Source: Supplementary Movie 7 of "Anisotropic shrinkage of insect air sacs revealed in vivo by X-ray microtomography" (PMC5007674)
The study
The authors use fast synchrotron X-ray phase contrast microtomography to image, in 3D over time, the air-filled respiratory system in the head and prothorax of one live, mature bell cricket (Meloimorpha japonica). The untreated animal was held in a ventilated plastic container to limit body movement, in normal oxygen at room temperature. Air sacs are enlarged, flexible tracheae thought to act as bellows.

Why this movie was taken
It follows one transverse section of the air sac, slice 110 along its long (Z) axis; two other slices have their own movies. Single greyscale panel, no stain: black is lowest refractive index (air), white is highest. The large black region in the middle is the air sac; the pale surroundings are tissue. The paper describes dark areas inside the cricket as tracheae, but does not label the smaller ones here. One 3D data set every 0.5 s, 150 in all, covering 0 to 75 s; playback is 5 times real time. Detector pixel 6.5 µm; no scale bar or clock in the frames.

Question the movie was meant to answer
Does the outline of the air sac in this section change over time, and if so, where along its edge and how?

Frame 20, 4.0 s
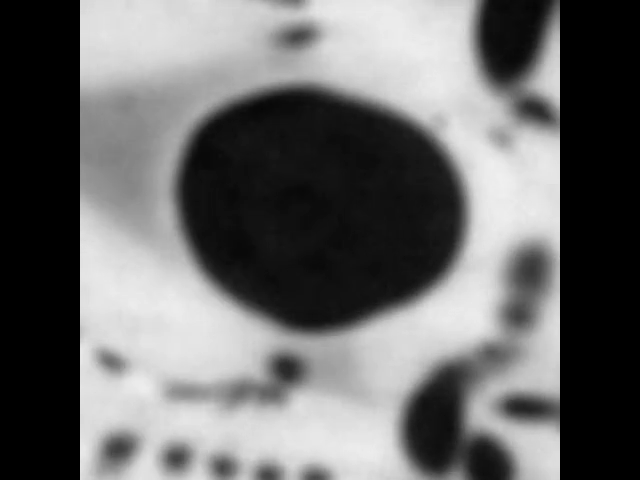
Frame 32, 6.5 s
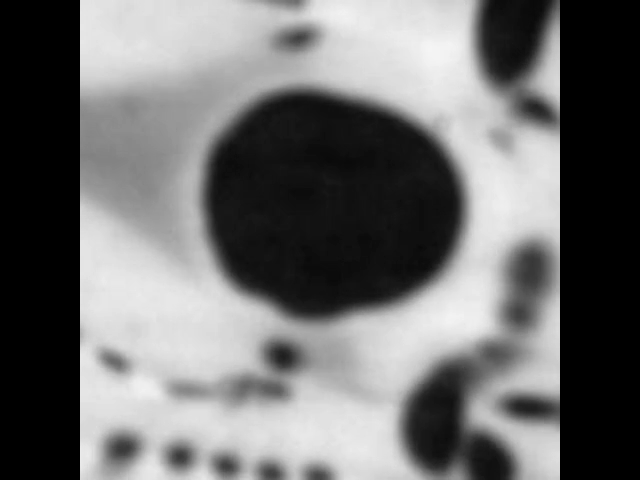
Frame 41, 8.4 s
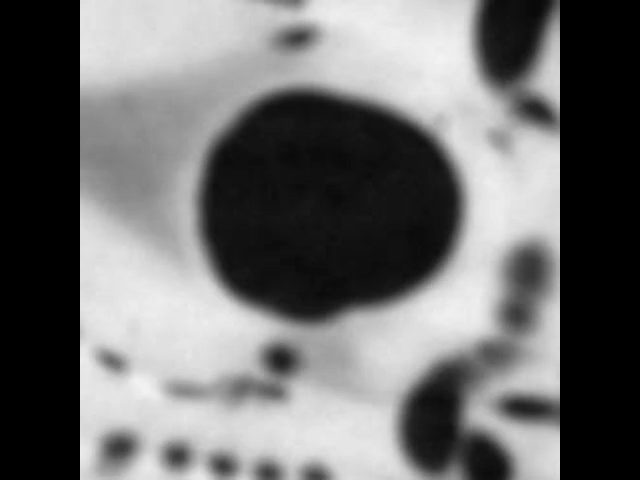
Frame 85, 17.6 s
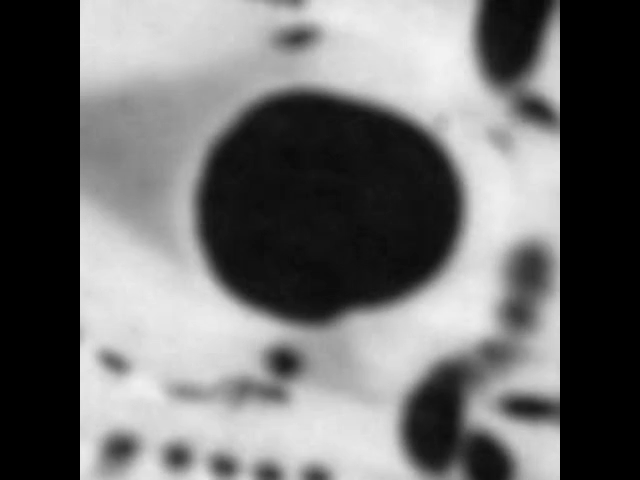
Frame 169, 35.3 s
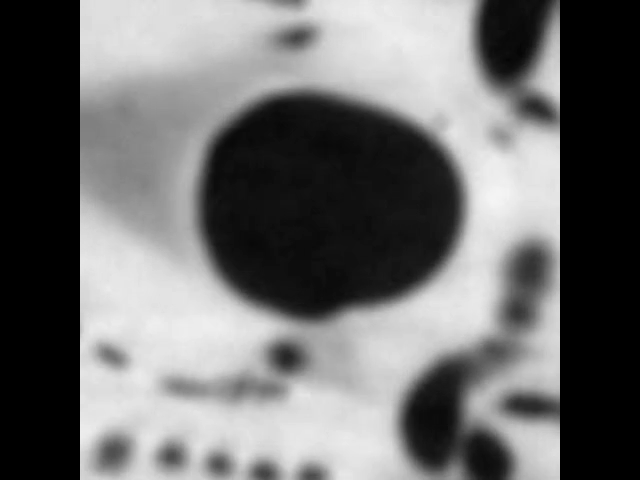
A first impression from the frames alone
A brief corner recurs on its own slower, irregular rhythm, out of step with the bellows cycle. Seen in frames: the upper left wall juts into a corner seven times, peaking near 2.9, 14.1, 24.5, 36.1, 47.2, 61.3 and 74.5 s. The intervals are about 10-14 s, while the fill-empty cycle averages about 8.8 s. The kymograph shows the corners as short dark tongues at the upper end of the sampled line, and they fall in filled, emptying, emptied and refilling phases. Two pumping cycles have none. Size and pumping phase therefore do not set the corner alone. Established knowledge: air sacs have no muscle of their own. Inference: a second driver acts on the sac, such as a muscle, foregut movement or a squeeze on another part of the sac. Two mechanical rhythms acting on one sac would mean it is not just a bellows driven by one breathing pump.

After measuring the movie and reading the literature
Second rhythm squeezes cricket's air-filled sac
In one cricket filmed for 75 seconds, a brief squeeze every 10.5 to 14 seconds pushed a corner out of the wall of an air-filled sac, 7 times of 7 together with changes higher up the sac; the paper already reports this second rhythm beside the 8.7-second pumping, and its cause is untested.

What drives the corner could not be tested: there are no muscle or nerve recordings, no second animal and only 75 s of film.

The corner itself is real. The sac in this cricket's prothorax fills and empties about every 8.7 s, mostly by movement of its left and lower wall. On top of that the upper left wall juts out 7 times, by 12-16 pixels against a background spread of 1.8, at intervals of 10.5-14 s with a mean of 11.8 s. Five events can be given a bellows phase and they are spread over the cycle; that is too few to exclude loose coupling.

It is not only a scan fault. The corner edge is slightly soft in 5 of 7 events, as expected from a wall moving during a half-second scan, but the still edge is unchanged. The events also appear in both other slices. At slice 290 a lower-left bulge comes 7 times of 7, half a second early in 5; at slice 180 the upper left wall dents (6 of 7 automatic, the last visible in the difference image); a trunk beside the sac narrows by 4-8% in 7 of 7. The corner is thus one local face of a pulse of the upper sac. Whether displaced gas makes it is unsure: slice 110 area rises across the corner in 5 of 7 events and falls in 2, and two of the rises coincide with normal filling. Small shifts of tissue in slices 180 and 290 at every event, and a 2-pixel shift of one trunk in 6 of 7, keep head or neck movement open.

The paper has most of this. It plots an 11.8 s rhythm for slices around 180, 11.5 s for one trunk, and outward motion of this wall at 25 s. It does not say that the corner recurs in slice 110 or tie it to that pulse. The first reader's second rhythm is sound but published; the named drivers are guesses.

One untested reading deserves a check. The structure is a midline finger with a closed front, no branch visibly joins it, and its rim is denser than that of the two trunks measured. It could be gas-filled foregut. Locust foregut has two pattern generators and pumps air at moult, but this animal was a mature adult, the sac's lower end leaves the field and no oesophagus was traced. A wider scan or dissection would decide.

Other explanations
Driver of the second rhythm, all untested, roughly summing to one. 1) Artefact: 0.03. For: softer corner edge in 5 of 7. Against: 7 of 7 events, three slices, still edge unsoftened. 2) Head, neck or leg movement: 0.25 (raised). For: small landmark shifts at 7 of 7 events in slices 180 and 290, 2.1-2.7 px for one trunk in 6 of 7, and the trunk narrows 7 of 7. Against: slice-110 landmarks mostly unmoved, and the moved ones may be pushed by the sac. 3) Neck or thoracic muscle squeezing the sac: 0.27. Authors say muscle action was not revealed. 4) Gut-wall peristalsis, the sac being foregut: 0.35, see novel case. 5) One pump with varied outcome: 0.1. Against: 8.71 against 11.83 s and mixed phases; but only 5 events have a phase.

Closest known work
Nearest: PMC5007674 (opened), same animal and data; has the 11.8 s rhythm and the corner at 25 s (1 of our 7). Left as new: only the 7-of-7 match of the slice-110 corner to that pulse, and its event-by-event timing across three slices. PMC2672055 (opened, passages): grasshopper trunk and air-sac compressions independent of pericardial compressions, 0.8-1.0 Hz; different organs, much faster. PMC1831761 (opened, passages): X-ray films of beetle tracheal collapse, bubble moving in the oesophagus, crop squeezing; no two rhythms on one sac. PMC3429060 (opened, passages): locust foregut moves food and pumps air at moult under two pattern generators; slowly bursting isolated preparations averaged 0.073 +/- 0.087 Hz, against 0.085 and 0.115 Hz here, so the match is loose. Other hits not opened.

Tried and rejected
Phase locking: not decidable (5 events placed, script used 4). Smear as sole cause: rejected, though slight softening is present in 5 of 7. Complete stillness of surroundings, claimed in my first draft: withdrawn. Gas displacement shown by a rise in slice 110 area: only 5 of 7. Top-slice 22.5 s rhythm as a third clock: area dips at 3, 25, 47.5 s fit it, the fourth at 61.5 s does not, and the wall bulges at 7 of 7. Not used: registration boxes holding the sac wall, and one 628% area value from a trunk merging with the sac in segmentation.

